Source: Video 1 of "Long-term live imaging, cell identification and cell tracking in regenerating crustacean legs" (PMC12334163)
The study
The authors develop continuous confocal imaging of amputated legs in the crustacean Parhyale hawaiensis, with cell tracking and staining after imaging to identify cells. The animal is not kept under anaesthesia; the transparent cuticle of the leg is glued to a coverslip, and imaging is kept gentle to limit light damage.

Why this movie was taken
It is a reference recording (dataset li48-t5) of one T5 leg cut at the distal part of the carpus (a leg segment). Transgenic animals express H2B-mRFPruby from a heat-shock promoter, so nuclei and chromatin appear in greyscale; cell outlines are not labelled. Heat shocks may be repeated during filming to boost the signal, and resulting image shifts are corrected. Single panel, maximum projection of z slices 3–10, 20x objective. Proximal is left, the amputation site is right. The printed clock gives hours post amputation (hpa), 0 to 112; frames are probably about 20 min apart (inferred from frame count). Scale bar 20 µm.

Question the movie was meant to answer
How do the cells and tissues of the leg stump behave over time after amputation, and when and where do movements, divisions and changes in tissue shape occur?

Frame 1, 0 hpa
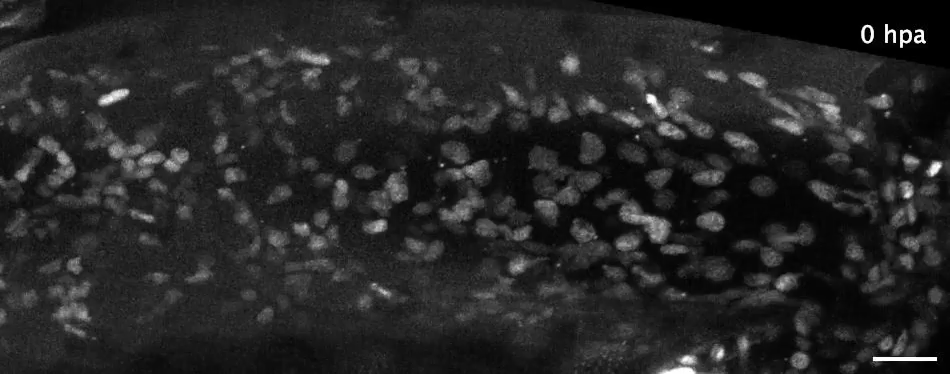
The stump is a cuticle tube lined by a single-layered epidermis that secretes it, enclosing muscle, nerves and haemolymph with circulating haemocytes. From other work on Parhyale, haemocytes help plug the cut with a melanised scab, epidermis closes beneath it, and lineage-restricted ectodermal and mesodermal progenitors rebuild the missing segments inside the old cuticle, to be released at a molt. The recording asks when and where cells of this one stump move, divide and reshape tissue. H2B-mRFPruby marks chromatin, so cell type must be guessed from nuclear shape and position, and brightness partly reflects how strongly each cell answered the heat shock.

At 0 hpa the tissue is freshly cut and still has its intact-leg organisation. Nuclei are spread along the carpus, mostly smooth with finely textured interphase chromatin, and I see no clear mitotic figures, consistent with a largely non-dividing adult epidermis. Large rounded nuclei in the distal middle are probably epidermal cells seen face-on, while slender nuclei aligned with the leg axis along the flanks may be epidermis seen edge-on or cells associated with muscle or nerve. Smaller, crowded nuclei at the cut could be haemocytes gathering or damaged tissue; a single frame cannot show whether they have migrated there.

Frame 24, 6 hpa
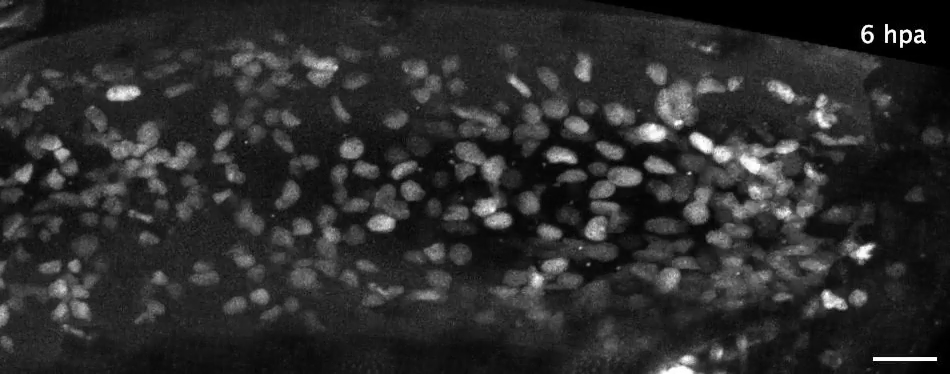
The stump is probably sealing its wound: within six hours cells pile up just inside the cut, while the proximal carpus barely rearranges. The distal lumen, sparsely populated at first, gains irregular, overlapping nuclei from about 2 to 3 hpa, and by 4 to 6 hpa they form a dense mass with a fairly sharp distal limit. Such rapid crowding without clear mitotic figures points to migration, not division. In other Parhyale legs haemocytes plug the cut within 15 minutes, and an epithelial layer can lie beneath the plug by 5 hpa (PMC5079749), so the mass here may mix late-arriving haemocytes with spreading epidermis; chromatin alone cannot separate them.

Most of the nuclei at and beyond the cut at 0 hpa have faded or gone. Some may be haemocytes of the first plug, since elsewhere their fluorescence disappears as the scab melanises around them (PMC5079749); others may be dying or displaced. A few bright, misshapen remnants there could be condensed chromatin of damaged cells. Landmark nuclei near the proximal end hold their places, so the strongest response is local. Nuclei brighten more widely, probably as heat-shock-induced H2B-mRFPruby accumulates.

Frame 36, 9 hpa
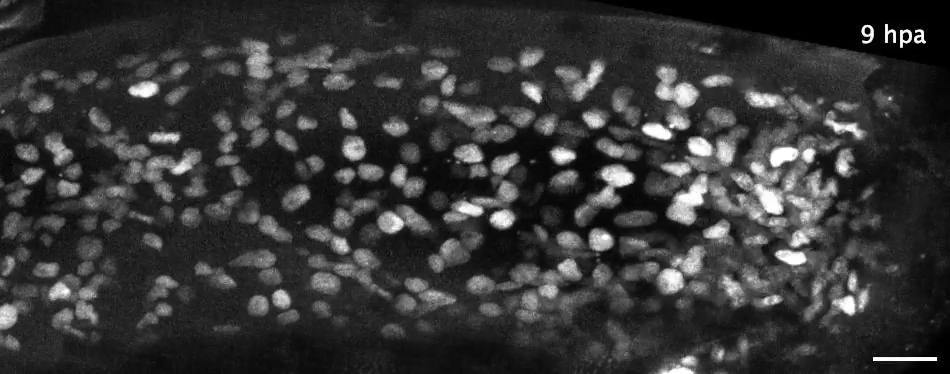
The wound-associated cell mass is still remodelling and spreading toward the cut, which suggests that cells are still being recruited and the seal is not yet settled. Nuclei now fill the distal end more fully, and on the lower side slender, tilted nuclei line up near the cut where the tissue was sparser at 6 hpa. Inside the mass, neighbours change within tens of minutes. A very bright nucleus, probably one cell, appears irregular near 7 hpa, rounded at 8 and elongated at 9, as expected of a mobile cell squeezing through crowded tissue. Haemocytes are plausible, but migrating epidermal cells could look similar.

Mid-carpus nuclei largely keep their neighbours, so the whole epidermis is not streaming distally. Between 8 and 9 hpa, however, some proximal nuclei shift and the central proximal cluster loosens, perhaps through muscle movement or passing haemocytes. There, some 210 µm from the cut, a large, round nucleus is replaced within about an hour by a dense bar of chromatin about 10 µm long, most probably a metaphase plate. A lone cell far from the wound thus seems to have entered mitosis, although its daughters have not yet separated.

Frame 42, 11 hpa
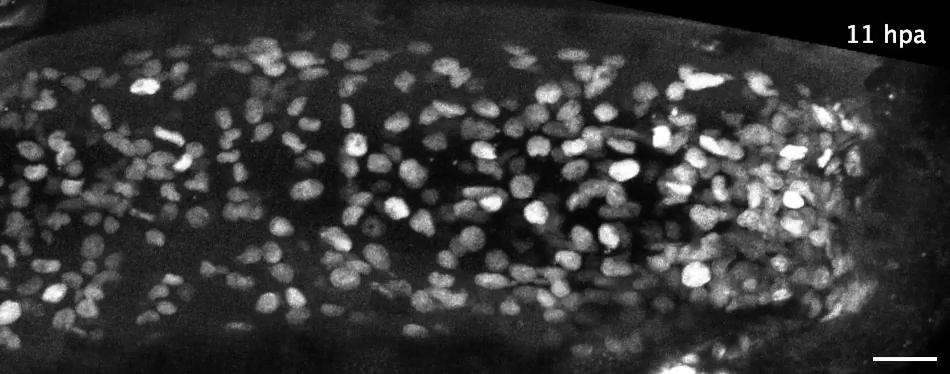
Epidermal cells in the distal carpus are probably now being drawn toward the wound, adding to the recruitment of haemocytes. A large, round, bright nucleus beside the lower part of the cell mass moves steadily about 7–8 µm toward the cut in two hours, and another in mid-carpus advances about 10 µm. Several mid-carpus neighbours move little, and proximal landmarks stay put, so this is not whole-leg drift. This extends the earlier view of a strictly local response: individual cells farther back are also moving, by crawling or by tissue pull, which nuclei alone cannot separate.

Within the mass, bright nuclei keep changing shape and neighbours, so the plug is still fluid, although its distal edge looks more compact.

The proximal chromatin bar stays thin and dense and swings repeatedly, yet does not split over the two hours. This fits a metaphase plate turning with its spindle and waiting long before anaphase; a damaged or stressed cell could delay in the same way.

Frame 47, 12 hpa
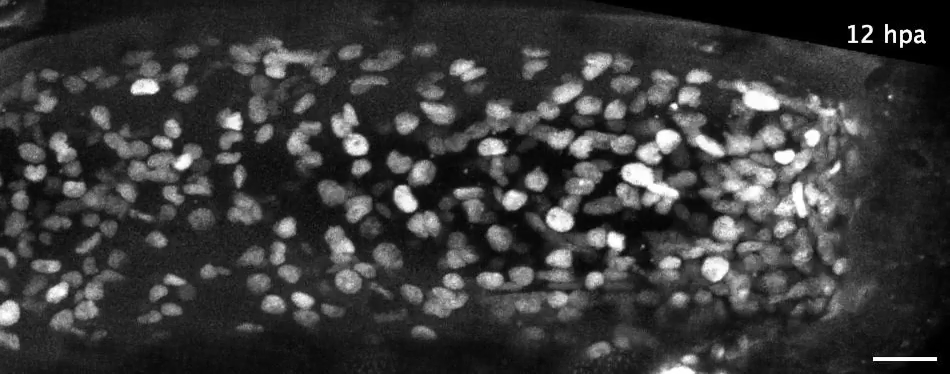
Epidermal cells are probably now joining the distal movement more broadly, so the stump looks to be moving tissue toward the wound as well as gathering haemocytes there. The round, bright nucleus beside the lower part of the mass advances another 6 µm, and a mid-carpus nucleus about 7–8 µm. A large, elongated nucleus on the upper flank is faster: it barely moves at first, then covers most of roughly 18 µm in about 40 minutes. Such spurts suggest active crawling, though tissue pull could contribute. Most proximal landmarks stay put.

At the wound face, several nuclei now lie lengthwise across the leg and the mass has a tidier distal edge, as expected if cells are flattening against the scab. Whether they form a continuous epithelium cannot be judged without cell outlines.

The proximal cell completes its division, the first clear one in this leg. At about 11.7 hpa its bar is replaced within one 20-minute interval by two short plates about 7 µm apart, and by 12 hpa both daughters have rounded, less compact nuclei. Metaphase lasted over two hours, slow but not arrested.

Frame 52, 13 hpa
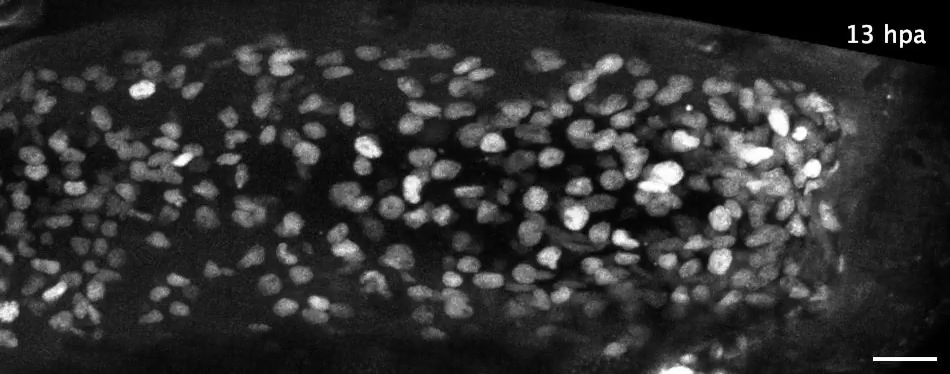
A second cell far from the wound divides now, while cells near the cut go on converging on it. In the proximal carpus, roughly 230 µm from the cut, a chromatin bar splits within about 20 minutes into two parallel plates some 4–5 µm apart: a clear anaphase, about an hour after the first division. A mid-carpus nucleus also becomes coarse, then arch-shaped, perhaps a prometaphase, though dying chromatin could look similar. With so few divisions, none of them near the cut, migration still accounts best for the crowded wound.

The large upper-flank nucleus travels about 8–9 µm distally and inward, turning gradually across the leg, as expected of a cell rounding the corner onto the wound face. The bright pair behind the mass advances about 9 µm, but the round nucleus beside the lower mass slows to 2–3 µm, so cells are not moving in lockstep. At the face, a rod-like crosswise nucleus shifts and rounds up, so that shape did not mark settled, flattened epithelium.

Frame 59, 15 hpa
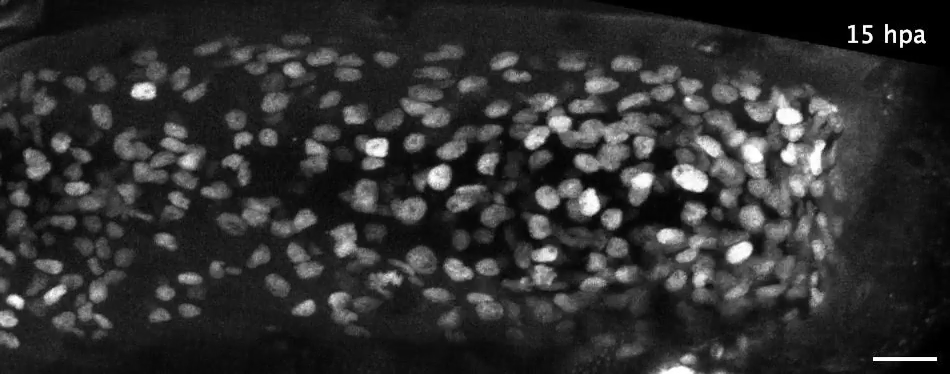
The distal epidermis is probably closing over the wound, fed by a broad but uneven movement of cells toward it. Slender nuclei lying crosswise now form a thin, nearly continuous row behind a straight wound face, reaching its lower corner, while the outermost nuclei fade into the hazy scab. This supports flattening against the scab better than the lone rod-like nucleus did, though a sealed epithelium still cannot be confirmed.

Behind the face, several bright nuclei advance about 7–9 µm, including the round one beside the lower mass, which regains speed late in the interval. A mid-carpus nucleus also moves about 8 µm, while the proximal landmark is still. The bright pair separates: the large partner advances about 7 µm and the rod drifts back about 3 µm. They were therefore not a moving unit, and neighbours slide past each other rather than travelling as a rigid sheet.

The coarse mid-carpus nucleus draws together into a ragged bar by 14 hpa and holds that form until 15 hpa without splitting. This makes prometaphase and a slow metaphase more plausible than dying chromatin.

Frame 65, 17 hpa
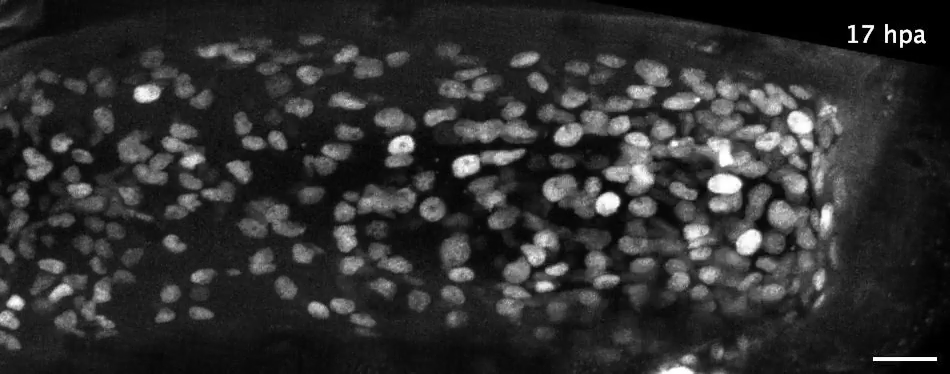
The distal epidermis keeps moving toward the wound, and two more cells divide, progressively closer to the cut. The coarse mid-carpus nucleus proves to have been mitotic: its ragged bar splits at about 15.7 hpa into two plates roughly 7 µm apart, and both daughters regain smooth, rounded nuclei by 17 hpa. About 90 µm behind the wound face, a second nucleus with coarse chromatin condenses into a slanted bar by about 16 hpa, then splits into two parallel plates roughly 6 µm apart: prophase, metaphase and anaphase in under two hours. Divisions remain rare, so migration still supplies most cells.

Mid-carpus nuclei advance about 8–9 µm while the proximal landmark stays nearly still. The large bright nucleus farther forward covers about 11 µm in roughly the first hour, then stops, perhaps obstructed by crowding. The round one beside the lower mass shifts only 4–5 µm, partly inward.

At the face, a bright crosswise nucleus, probably one cell throughout, slides about 19 µm along the wound, fastest around 16 hpa. The lining there looks thinner and flatter, but its cells still rearrange.

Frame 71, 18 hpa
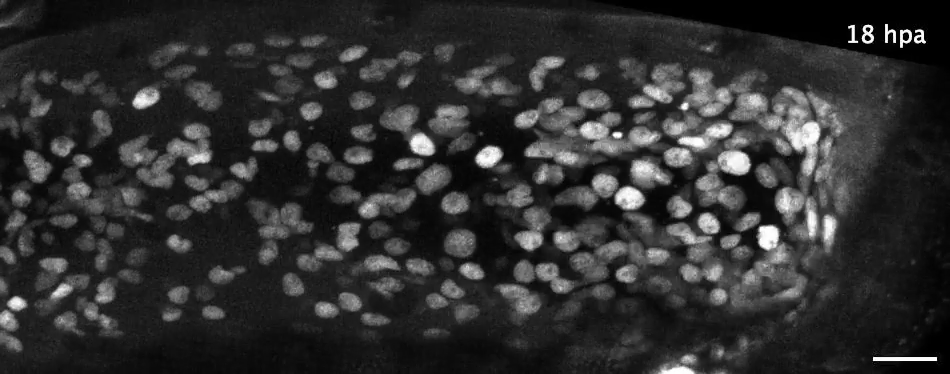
The distal epidermis is still feeding cells toward the wound, and at least one of the arriving cells may now be preparing to divide. The round, bright nucleus beside the lower mass advances about 6 µm, mostly in the first 40 minutes, then stalls some 18 µm behind the wound face and becomes compact and jagged. This suggests chromatin condensing for mitosis, though death remains possible until it splits.

The stalled large nucleus resumes, shifting about 7 µm, mostly across the leg, so its earlier pause was not settling. Mid-carpus nuclei advance 6–7 µm while the proximal landmark stays put. Near the upper corner, a bright nucleus slides about 5 µm and turns crosswise. Lower on the face, two bright crosswise nuclei now lie side by side, so the lining is still gaining cells and may be overlapping or tilted rather than simply thinning.

Small, smooth, intensely bright chromatin bodies persist among the crowded cells. They are probably fragments of dying cells, perhaps inside phagocytic haemocytes.

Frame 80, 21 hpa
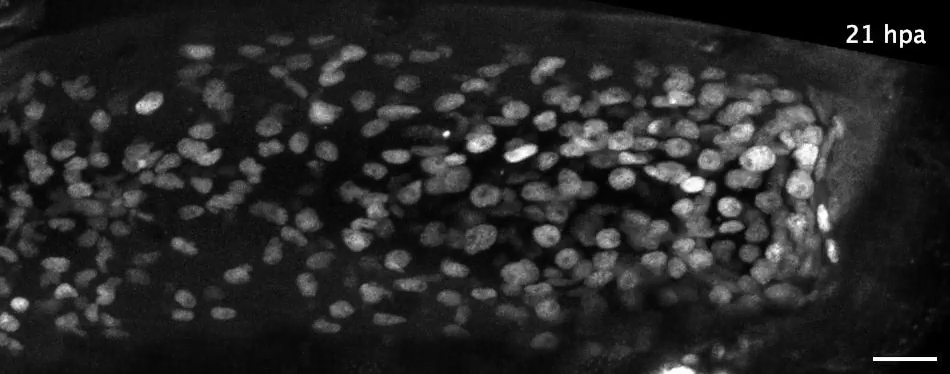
The distal tissue now adds a cell right behind the wound, so proliferation joins migration there, though only one clear division occurs. The jagged nucleus beside the lower mass was preparing for mitosis, not dying: its chromatin aligns as a metaphase plate, then splits into two plates within about 20 minutes. The daughters settle roughly 11 µm apart, and their chromatin loosens as they re-enter interphase.

Cells still converge on the cut. The bright nucleus behind the mass advances about 20 µm, narrowing as if squeezing between neighbours. The large one ahead moves 7 µm in a spurt, then stops. Mid-carpus nuclei advance 10–18 µm, while the proximal landmark barely moves.

At the face, the two crosswise nuclei slide from side by side to nearly end to end, as expected of a lining spreading thinner against the scab.

One small bright chromatin body appears to travel some 50 µm proximally, against this flow, mostly before about 20 hpa. A phagocytic haemocyte is probably carrying dead-cell debris away, although drift in haemolymph is possible.

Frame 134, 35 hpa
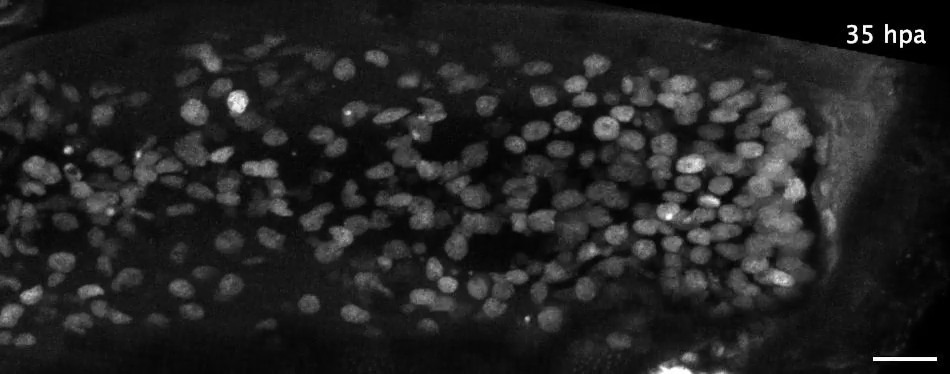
The regenerating tissue is probably separating from the scab now, as its inward movement slows. Until about 28 hpa the distal nuclei abut the scab. From 30 hpa a dark cleft opens, and by 35 hpa the tissue edge has pulled back roughly 5–8 µm. The thin crosswise nuclei fade, with faint remnants left along the scab, while plumper nuclei crowd into a smooth distal edge. I therefore revise my earlier reading: much of that thin row was probably scab-associated cells, perhaps haemocytes, and the new epidermis may lie behind it.

Mid-carpus tissue still moves distally, but at about 1 µm per hour after 28 hpa instead of 2–3 µm per hour around 18 hpa. This fits recruitment winding down, not yet stopped, as closure completes.

Three more cells divide early in this interval: two in the mid-carpus at about 22 and 25 hpa, and a large nucleus near the face, which turns coarse at 23 hpa and separates into two plates at 23.7. I find no clear anaphase from then to 35 hpa, so cell supply still rests mainly on migration.

Small, intensely bright chromatin bodies still appear among distal cells, one finally abutting a nucleus, as expected of debris inside a phagocyte.

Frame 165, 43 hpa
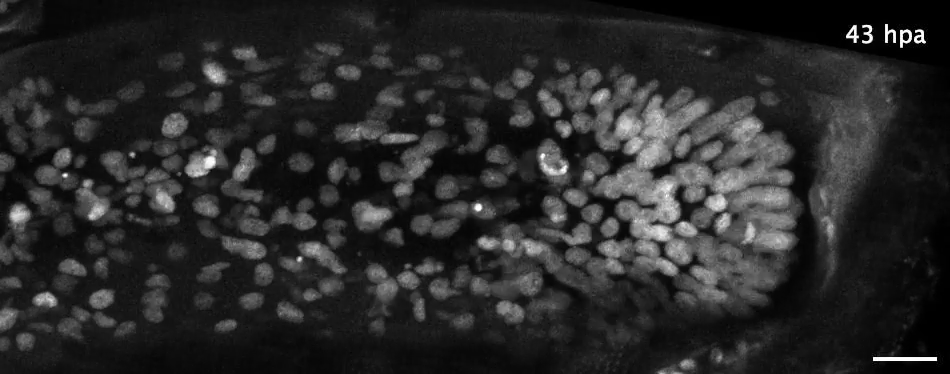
The new epidermis is organising into a tall, tightly packed epithelial cap, probably the start of the regenerating bud. Mostly rounded nuclei near the face give way to rods up to about 14 µm long. From about 38 hpa the rods line up along the leg axis, and by 41–43 hpa they fan out along the flanks, pointing toward the surface. This suggests cells elongating apicobasally as they crowd, and supports the idea that the epidermis lay behind the fading scab-associated nuclei.

The tissue also changes direction. Distal flow ends at about 36 hpa, and after 40 hpa mid-carpus and cap move proximally at about 1–3 µm per hour, probably as the epidermis detaches from the old cuticle. Because this starts before divisions become frequent, growth of the bud is unlikely to push it back.

Mitosis clearly resumes at the end: at 43.3 hpa a coarse central nucleus is replaced by two plates about 10 µm apart, with a metaphase plate nearby, and at 43.7 another compact bar lies near the surface.

Behind the cap, a nucleus-sized area breaks into a cloud of small fragments at 37 hpa, probably apoptosis. Bright fragments beside it then surround a darker centre, as expected of a debris-laden phagocyte, and shift about 20 µm proximally by 43 hpa.

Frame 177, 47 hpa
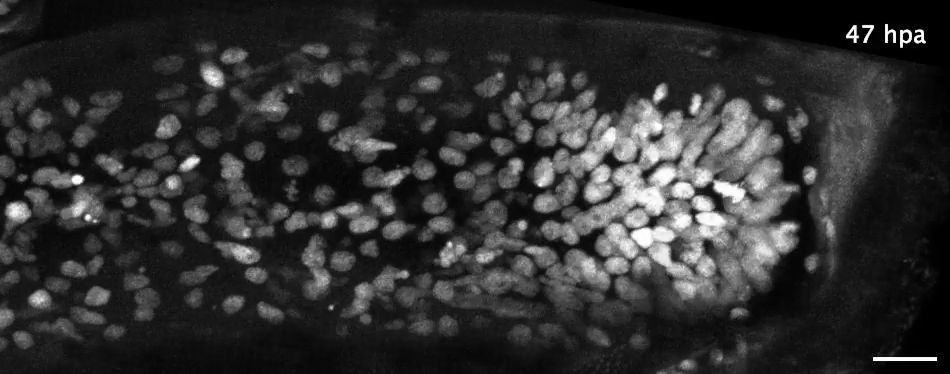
The regenerating bud has entered a burst of proliferation, so cell division now helps supply the cap. Near its centre, large nuclei become brighter and coarser by about 45 hpa. Two dense, ragged bars about 8–10 µm long, clear metaphase plates, then appear almost side by side. Twenty minutes later, at 46 hpa, compact daughter nuclei replace them, and a rounded cell nearby carries two parallel plates at opposite sides, a clear anaphase. Another central cell shows the same at about 46.7 hpa, and plates had also separated at the lower face at about 45. At 47 hpa two further mitotic figures are visible, one central and one at the upper flank.

The neat fan of rods loosens into rounded nuclei of mixed sizes, as expected if epithelial cells round up for mitosis and daughters reinsert, though a tilted view could contribute. A dimmer, lumpy bar about 160 µm behind the cap front suggests mitosis also reaches mid-carpus.

From about 45 hpa, several small nuclei lie in the cleft beyond the cap, probably haemocytes or shed epithelial cells. The fragment-laden body stays near its 43 hpa position until 46 hpa, which weakens the idea of steady proximal transport.

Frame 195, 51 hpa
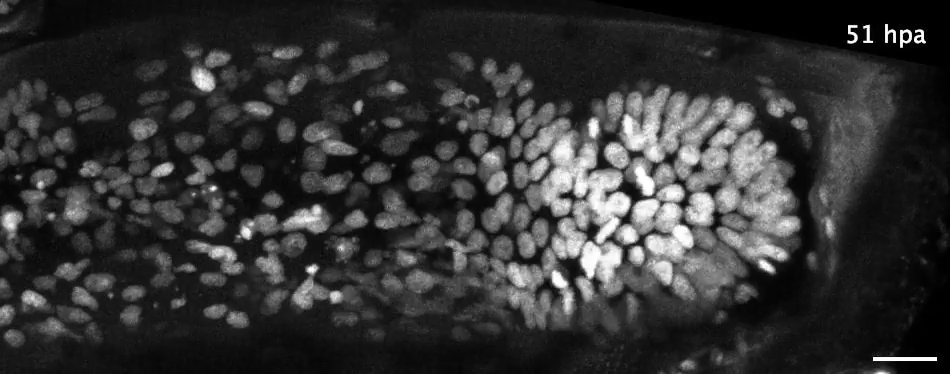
The bud is still in its proliferative burst, and its epithelium stays crowded and columnar while cells divide within it. At 50 hpa two compact, roughly parallel chromatin bars lie about 11 µm apart across a dark clearing, sister plates in late anaphase within the unlabelled cytoplasm of one rounded cell. A coarse, ragged nucleus beside them looks like prometaphase and separates into two plates 20 minutes later. Few clear figures remain about an hour later, but by 51 hpa several bars and plates lie in the centre and near both flanks. This unevenness hints at clustered divisions, though chance could produce it.

Rods fan out around the cap again by 48 hpa, so the earlier loosening did not mark lasting loss of columnar order.

The cap's distal edge barely moves, while the notch at its upper base sharpens and shifts about 10–14 µm proximally. A mid-carpus elongated nucleus moves back about 10 µm, and the proximal landmark only about 3–4 µm. The proximal withdrawal that began near 40 hpa has thus sped up, to about 3–4 µm per hour in mid-carpus, probably as epidermis detaches from the old cuticle and retracts behind the bud.

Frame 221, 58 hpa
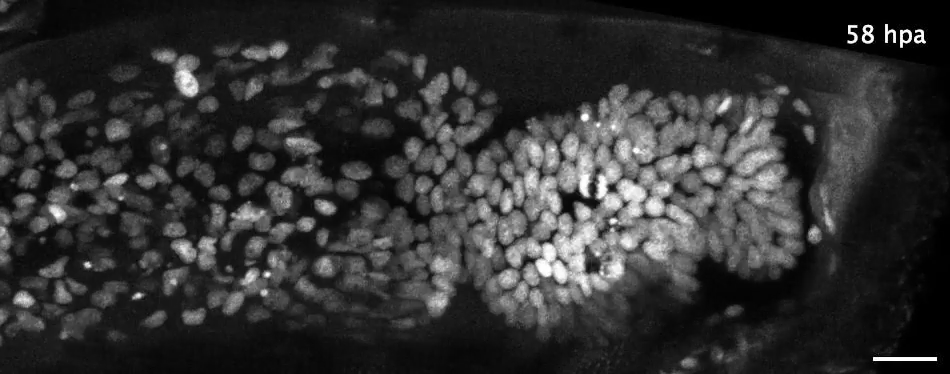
The regenerating bud is probably moving from a rounded cap toward a jointed leg tip, while divisions keep adding cells. The upper notch at its base moves about 20–25 µm proximally, but the distal edge barely advances; the bud thus lengthens mostly by retraction of its base. This supports tissue detaching and withdrawing inside the old cuticle: the bright upper-flank nucleus far back in the carpus also moves about 5 µm proximally. A lower constriction sharpens opposite the notch. From about 55–56 hpa another indentation deepens near the tip, setting off a distal lobe with fanned rods. It may be an early joint fold, though segment identity cannot yet be assigned.

Anaphase plates about 5 µm apart appear at 54 and 58 hpa, with other mitotic figures near the base and tip between. Nuclei become smaller and more numerous, as expected of repeated division. Smooth bright bodies persist by the upper surface, and a fragmented nucleus-like body appears lower at 58 hpa, so some cells are probably dying as others multiply.

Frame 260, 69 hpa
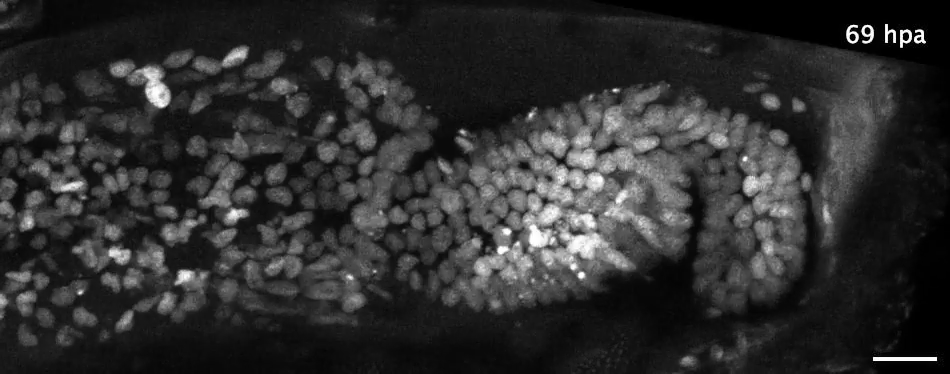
The regenerating bud is now mainly folding into a leg shape: its tip bends into a hook. The indentation near the tip becomes a narrow cleft about 30 µm deeper, mostly by 64 hpa, after which its inner end barely advances while the distal lobe continues to lengthen by roughly 10 µm. Elongated nuclei on the bud's side point into the cleft, as expected of columnar epithelium infolding. This strengthens the joint-fold reading; the lobe may be the future dactylus. Local epithelial bending is likely, with growth inside the confining old cuticle probably contributing.

The bud's base is still withdrawing, with the upper notch moving another 15–20 µm proximally and the bright upper-flank nucleus about 10 µm, while the distal edge barely moves. Retraction therefore now extends well into the carpus.

Cells keep dividing, though less densely than in the burst. Separating plates appear at 59 hpa at the bud's base, near 59 and 60 by the tip and upper flank, near 61 beside the cleft, and at 65 and 69 in the bud. In other Parhyale legs proliferation likewise continues at a lower level after about 20 h of burst (PMC5079749). Small bright bodies accumulate in the lower bud, probably debris from dying cells.

